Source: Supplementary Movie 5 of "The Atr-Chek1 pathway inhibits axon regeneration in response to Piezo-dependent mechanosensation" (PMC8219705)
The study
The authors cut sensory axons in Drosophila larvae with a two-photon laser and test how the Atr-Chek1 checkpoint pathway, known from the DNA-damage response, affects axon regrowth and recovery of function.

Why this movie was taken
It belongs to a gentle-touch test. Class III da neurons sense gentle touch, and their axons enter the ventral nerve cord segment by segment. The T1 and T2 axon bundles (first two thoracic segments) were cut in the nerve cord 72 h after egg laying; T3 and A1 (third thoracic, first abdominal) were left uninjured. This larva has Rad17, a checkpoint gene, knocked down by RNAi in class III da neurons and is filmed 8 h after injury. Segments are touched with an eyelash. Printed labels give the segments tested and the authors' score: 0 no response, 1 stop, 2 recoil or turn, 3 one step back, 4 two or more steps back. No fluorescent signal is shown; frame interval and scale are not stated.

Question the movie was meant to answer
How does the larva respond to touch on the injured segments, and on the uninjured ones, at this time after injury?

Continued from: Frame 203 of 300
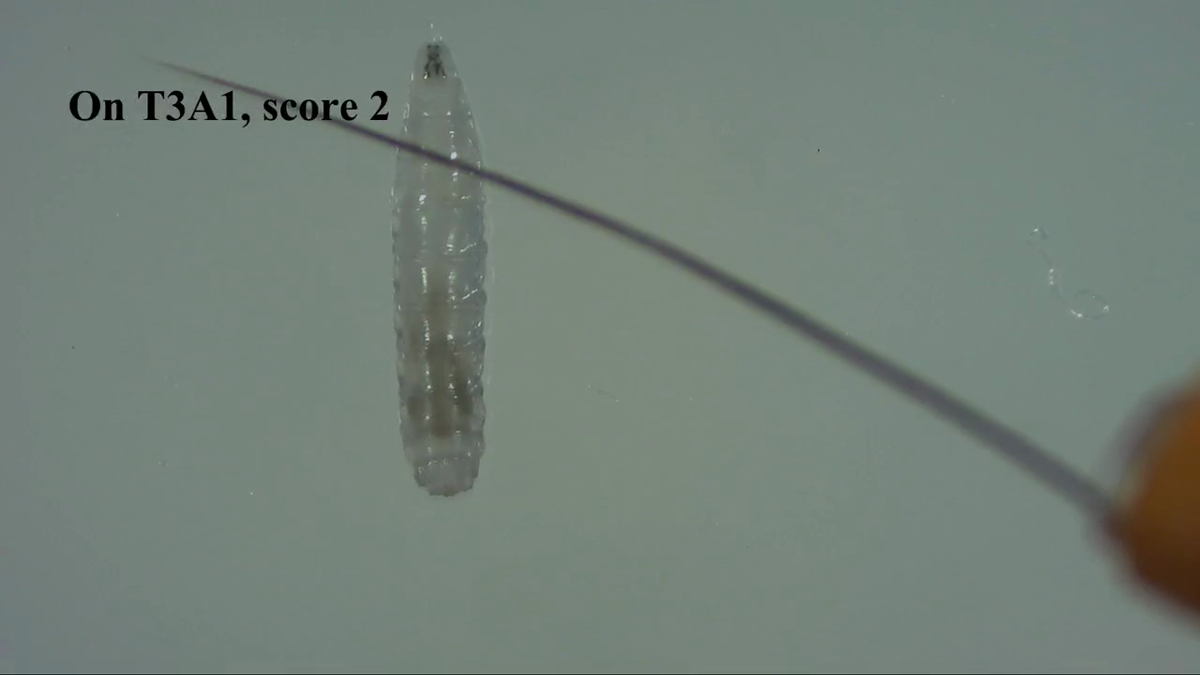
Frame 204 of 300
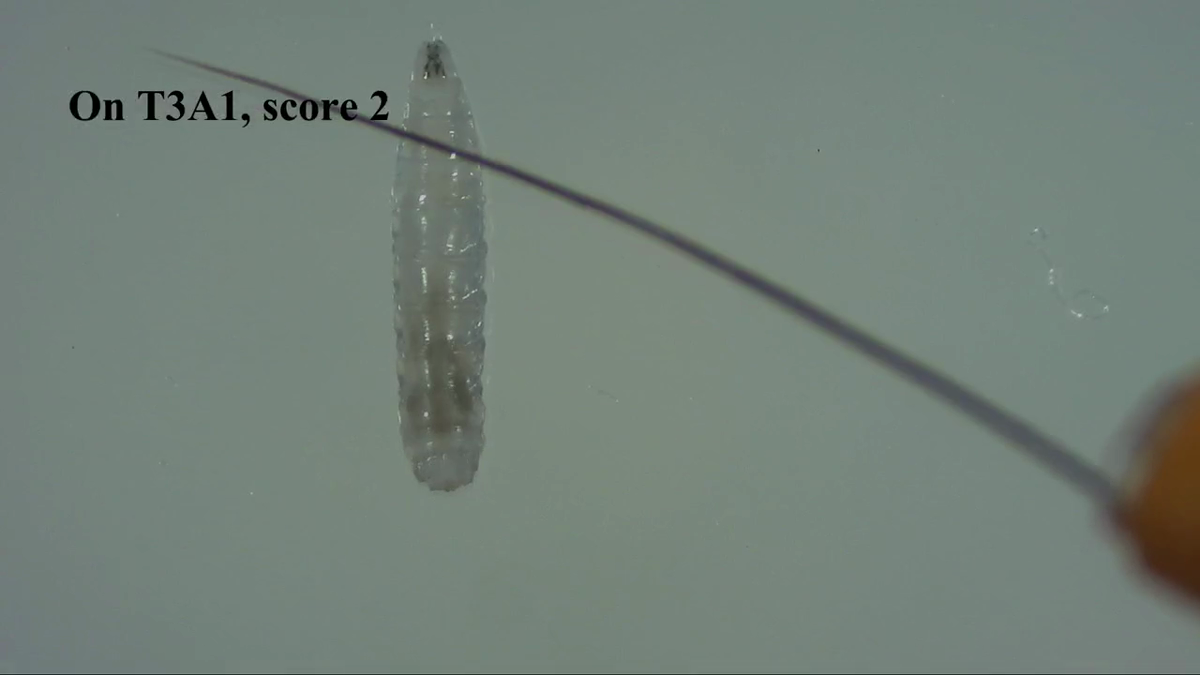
The larva has not yet responded: its cord circuit is still finishing the same forward stride. The tail edges forward by about 1% of a body length while the head barely moves and the mid-body folds stay nearly in place, as expected if rear muscles are still drawing the tail in. The larva shows no recoil, bend or backward step. One frame is too short to separate the head's slowing from a touch-evoked stop.

The stimulus changes more than the larva. The hair sweeps slightly headward, further than the body advances, and sharpens, so it is probably closer to the skin. It now crosses just under a quarter of the way back, probably near the T2–T3 border. If it is brushing the cuticle, intact T3 class III neurons could be starting to fire, but no dent in the skin proves contact. Drifting further forward would shift the touch onto T2, whose axons were cut, and weaken this as a test of the uninjured arc.

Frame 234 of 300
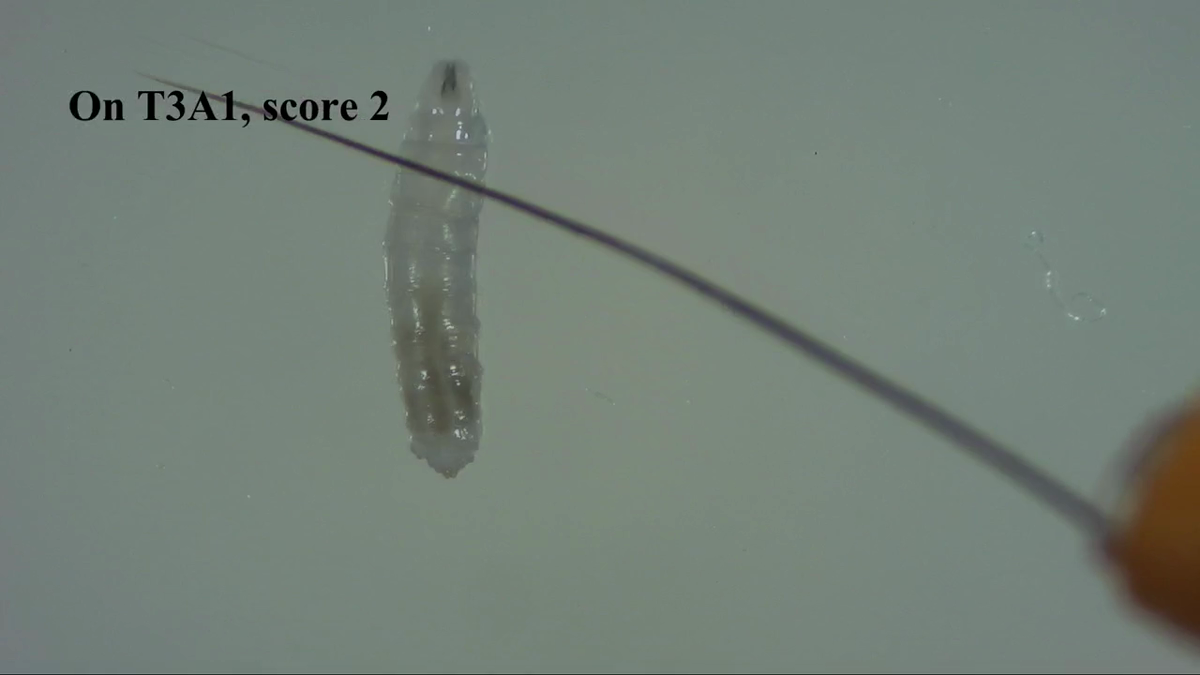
The larva now recoils, the first visible avoidance in this trial, and it does so before its peristaltic wave has reached the head. The tail first draws in by about 7% of a body length while the head barely advances. The contraction then runs forward through the abdomen to roughly 40% of the way back, probably near A1–A2. Behind it, the tail and gut contents slip back together by about 4%; a smaller slip followed the last wave, so this is probably relaxation after it passes. Within the last few frames the head swings sideways by about 4% and pulls back by about 6% of a body length, bowing the body gently, instead of extending as it did when the previous wave arrived.

The hair has been in its sharpest focus, probably at skin level near T3, for a dozen frames, then brushes slightly headward just before the recoil. Class III neurons there probably drove cord interneurons to interrupt the wave and shorten the front segments. The head starts back while the hair is still moving headward, so the hair did not simply drag it; only afterwards does the hair sweep tailward. This fits the score of 2 and suggests that Rad17 knockdown leaves touch sensing and the motor circuit working.

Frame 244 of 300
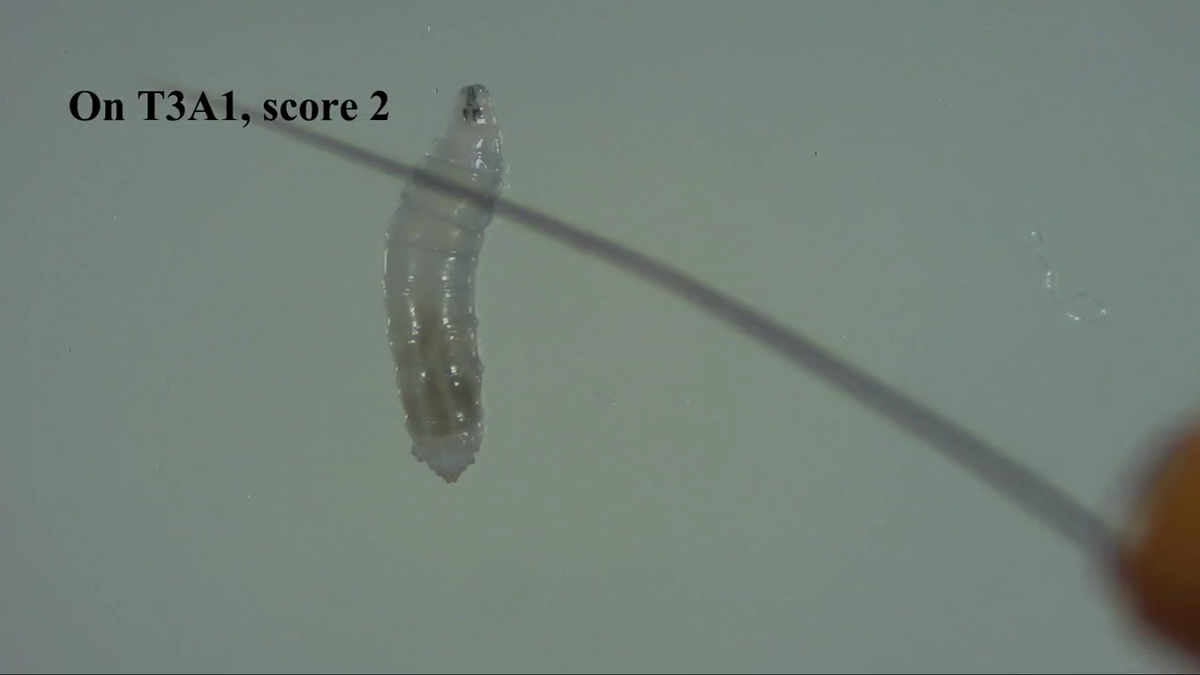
The larva completes its recoil and carries it into a sideways head turn. The head is pulled back by a further 8% or so of a body length within a few frames, and folds bunch up in the front segments. The recoil probably comes from longitudinal muscles shortening both sides of these segments. The head then swings gradually to one side, bending the front by roughly ten degrees, and its tip creeps forward again by about 2%. Stronger contraction on the inner side of the bend probably makes the turn. In other work, larvae touched on front segments also withdraw quickly, hesitate and then swing the head (PMC3514245).

The hair blurs as the head pulls back, so it is probably lifting, yet the turn continues. The head also retreats much further than the hair sweeps tailward, which argues against passive dragging. The hair still crosses near T3, consistent with intact class III axons driving the response.

The tail slips back only about 1% and no backward wave appears, so this is not a backward step, matching the score of 2.

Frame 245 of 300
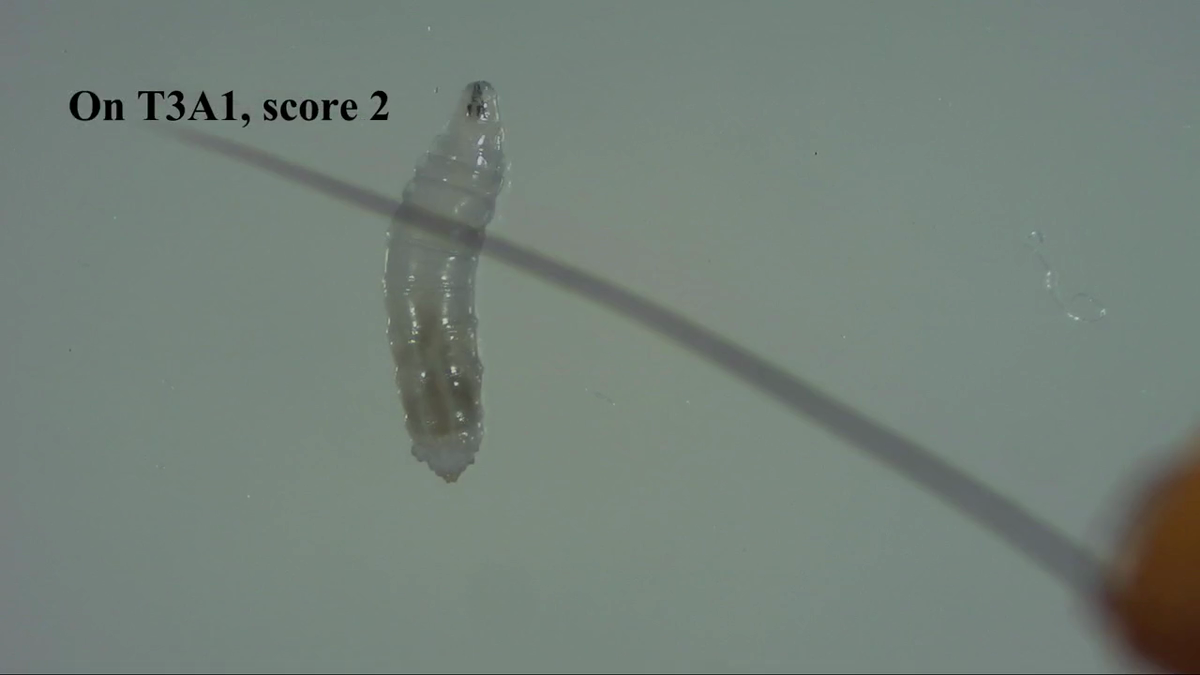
The larva holds its avoidance bend and carries the head turn slightly further, so the cord circuit's output outlasts the recoil. The mouth hooks shift sideways by about 1% of a body length and the head tip reaches forward by about as much, while the tail and dark gut contents stay put. The front longitudinal muscles probably remain more contracted on the inner side of the bend as the head goes on re-extending.

The hair sweeps tailward by about a tenth of a body length, yet the head does not follow it. This further weakens passive dragging as the cause of the turn. The hair now crosses about a third of the way back, probably near A1, but it is still blurred and most likely lifted, so it need not be touching the skin again. The larva shows no backward step, still in line with the score of 2.

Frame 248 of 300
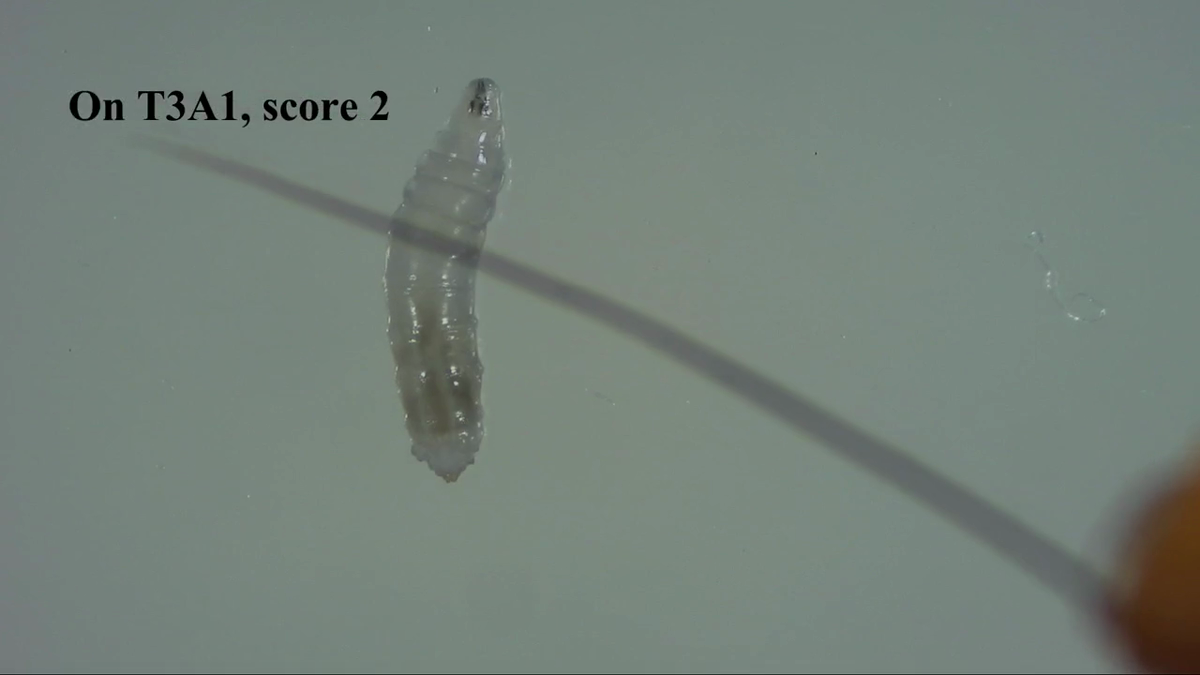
The larva holds its avoidance posture almost unchanged: the front segments stay bent to the same side, and the tail, mid-body folds and dark gut contents keep their places. The head tip and mouth hooks edge forward and sideways by just under 1% of a body length, a small continuation of the re-extension and turn. The front longitudinal muscles are probably still holding more tension on the inner side of the bend, while the cord circuit has started neither a forward nor a backward wave.

The hair moves tailward by about 5% of a body length in a single late step, and now crosses about two-fifths of the way back, probably at or behind A1. It remains blurred, and the body neither follows it nor recoils again, so it is probably lifted clear. The sustained bend is therefore more likely output persisting after the touch than a reply to a new one.

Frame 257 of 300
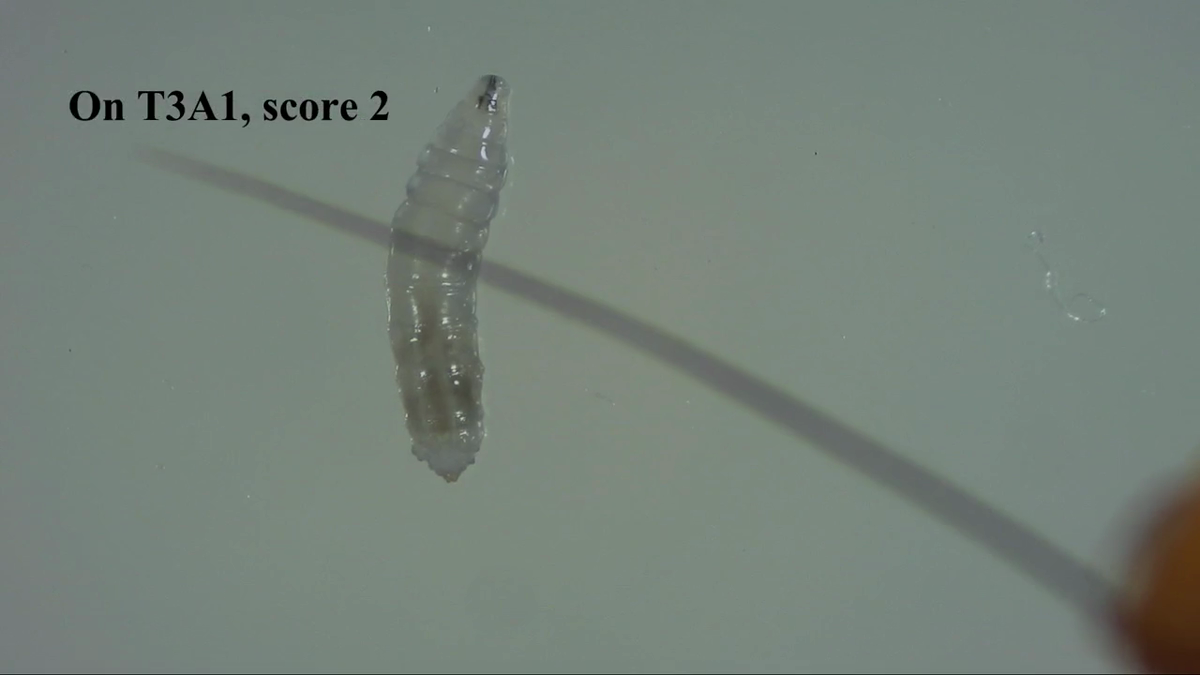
The larva slowly deepens its avoidance turn and keeps re-extending its head, while the rest of its body stays parked. The mouth hooks shift gradually by a further 2–3% of a body length toward the same side, and the head tip reaches forward by about 1%, becoming slightly more pointed. The front longitudinal muscles are probably relaxing from the recoil but staying more contracted on the inner side of the bend, which steers the head as it lengthens.

The tail and dark gut contents do not move, so the cord has not restarted a crawling wave in either direction, still in line with a score of 2. The blurred hair drifts tailward by about 3% early on and then holds still, yet the head keeps turning steadily. That favours output persisting inside the circuit over a fresh touch, although a light touch near A1 cannot be excluded.

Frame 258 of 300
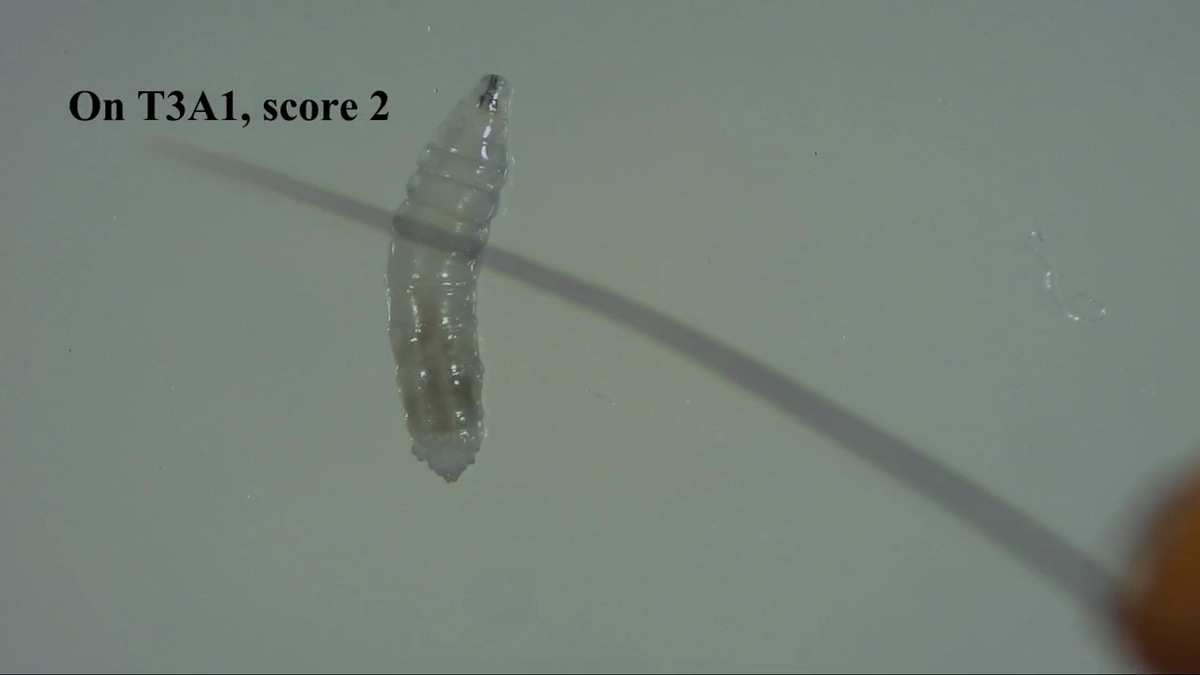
The larva holds its avoidance bend without visible change: the head, mouth hooks, body folds, dark gut contents and tail all keep their places. The slow turn and re-extension of the last interval gain nothing measurable in this single frame, which is too short to say that they have stopped. The front longitudinal muscles are probably still holding uneven tension, and the cord circuit has started neither a forward nor a backward wave.

Only the hair moves, shifting headward by about 3% of a body length and undoing its recent tailward drift. It still crosses about two-fifths of the way back, probably near or behind A1, and remains blurred. The skin folds beneath it are neither dragged nor dented, which supports the idea that the hair is lifted clear and that the posture is persisting output rather than a reply to new class III input. A very light brush cannot be excluded.

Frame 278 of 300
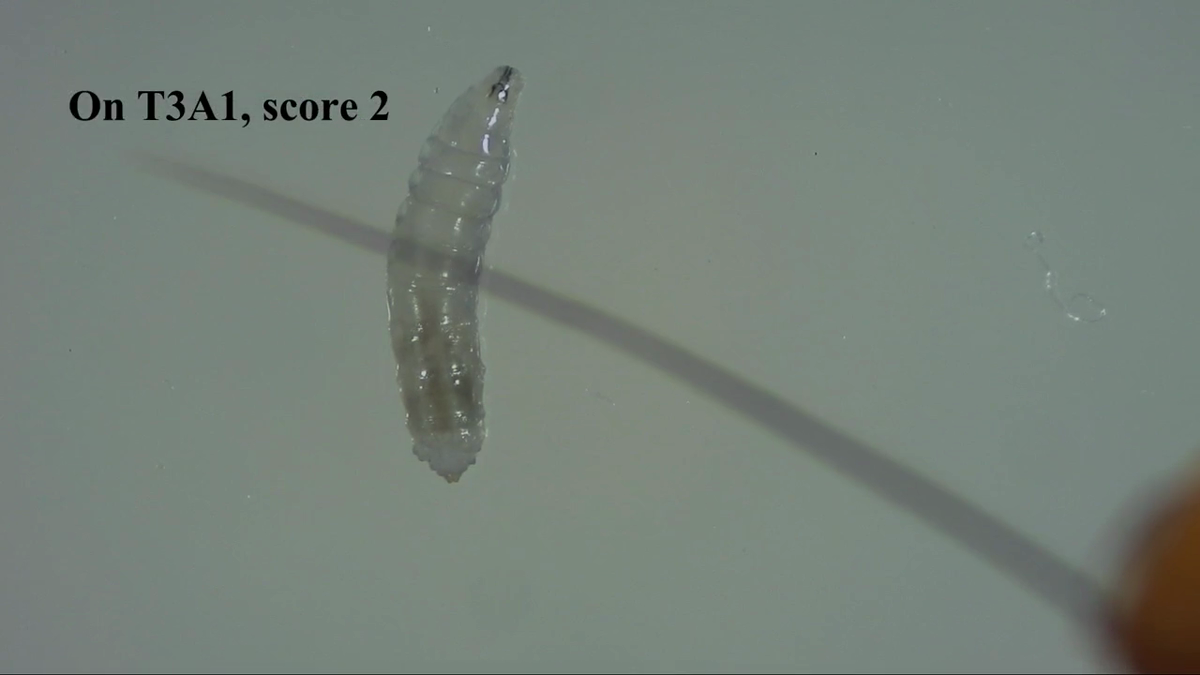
The larva keeps turning and re-extending its head while the rest of its body stays parked, so the avoidance response is easing into a new heading rather than growing into retreat. The mouth hooks move steadily sideways by about 3% of a body length and the head tip reaches forward by about 2%, leaving the front narrower and more pointed. The front longitudinal muscles are probably relaxing unevenly, letting body-fluid pressure lengthen the head while more tension remains on the inner side of the bend.

The tail stays put and the dark gut contents hardly shift, so no crawling wave in either direction is evident and the score of 2 still fits. The blurred hair ends about 5–6% further tailward, crossing close to mid-body, behind A1, while the head moves the opposite way. That argues against dragging and favours output persisting in the cord circuit, although exploratory head movement before crawling resumes would look similar.

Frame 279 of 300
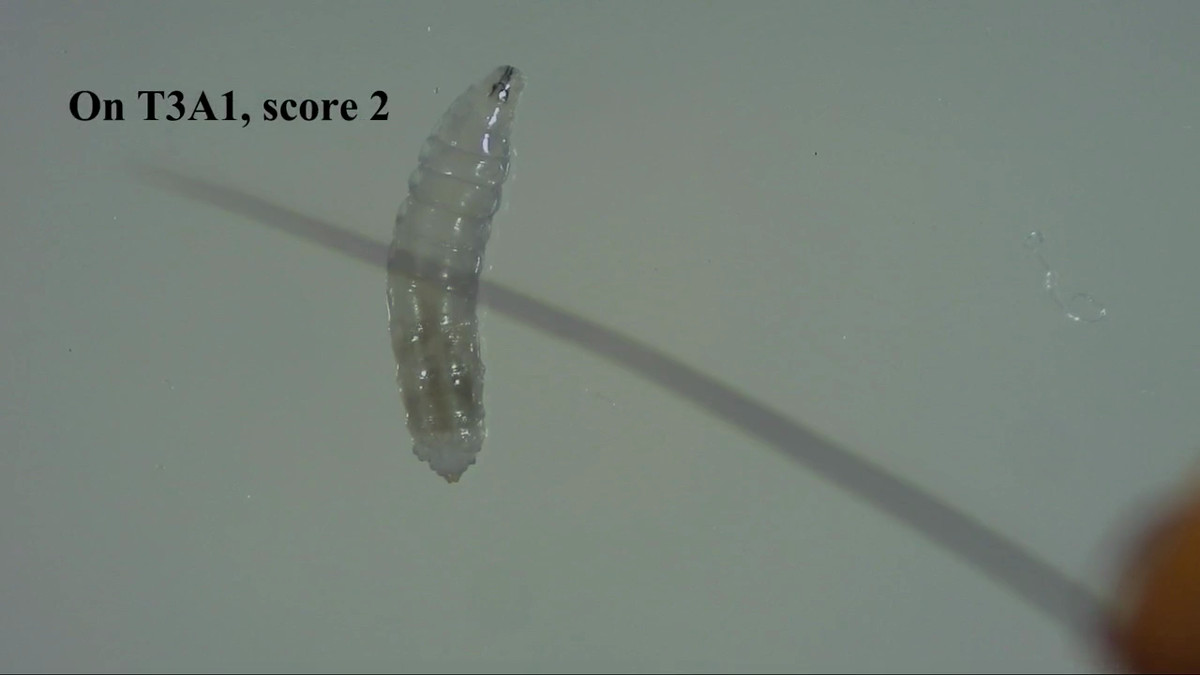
The larva holds its avoidance bend without measurable change: the head, mouth hooks, body folds, dark gut contents and tail all stay in place. The slow head turn and re-extension of the last interval gain nothing visible here, but a single frame is too short to say they have ended. The front longitudinal muscles are probably still holding uneven tension, and the cord circuit has not visibly started a crawling wave in either direction, still in line with the score of 2.

Only the hair moves, sliding tailward by about 3–4% of a body length to cross at roughly mid-body, well behind A1. It remains blurred, and the folds beneath it are neither dragged nor dented, so it is probably still lifted clear. Its position no longer tests T3/A1, and the posture most likely persists from the earlier touch rather than from new class III input.

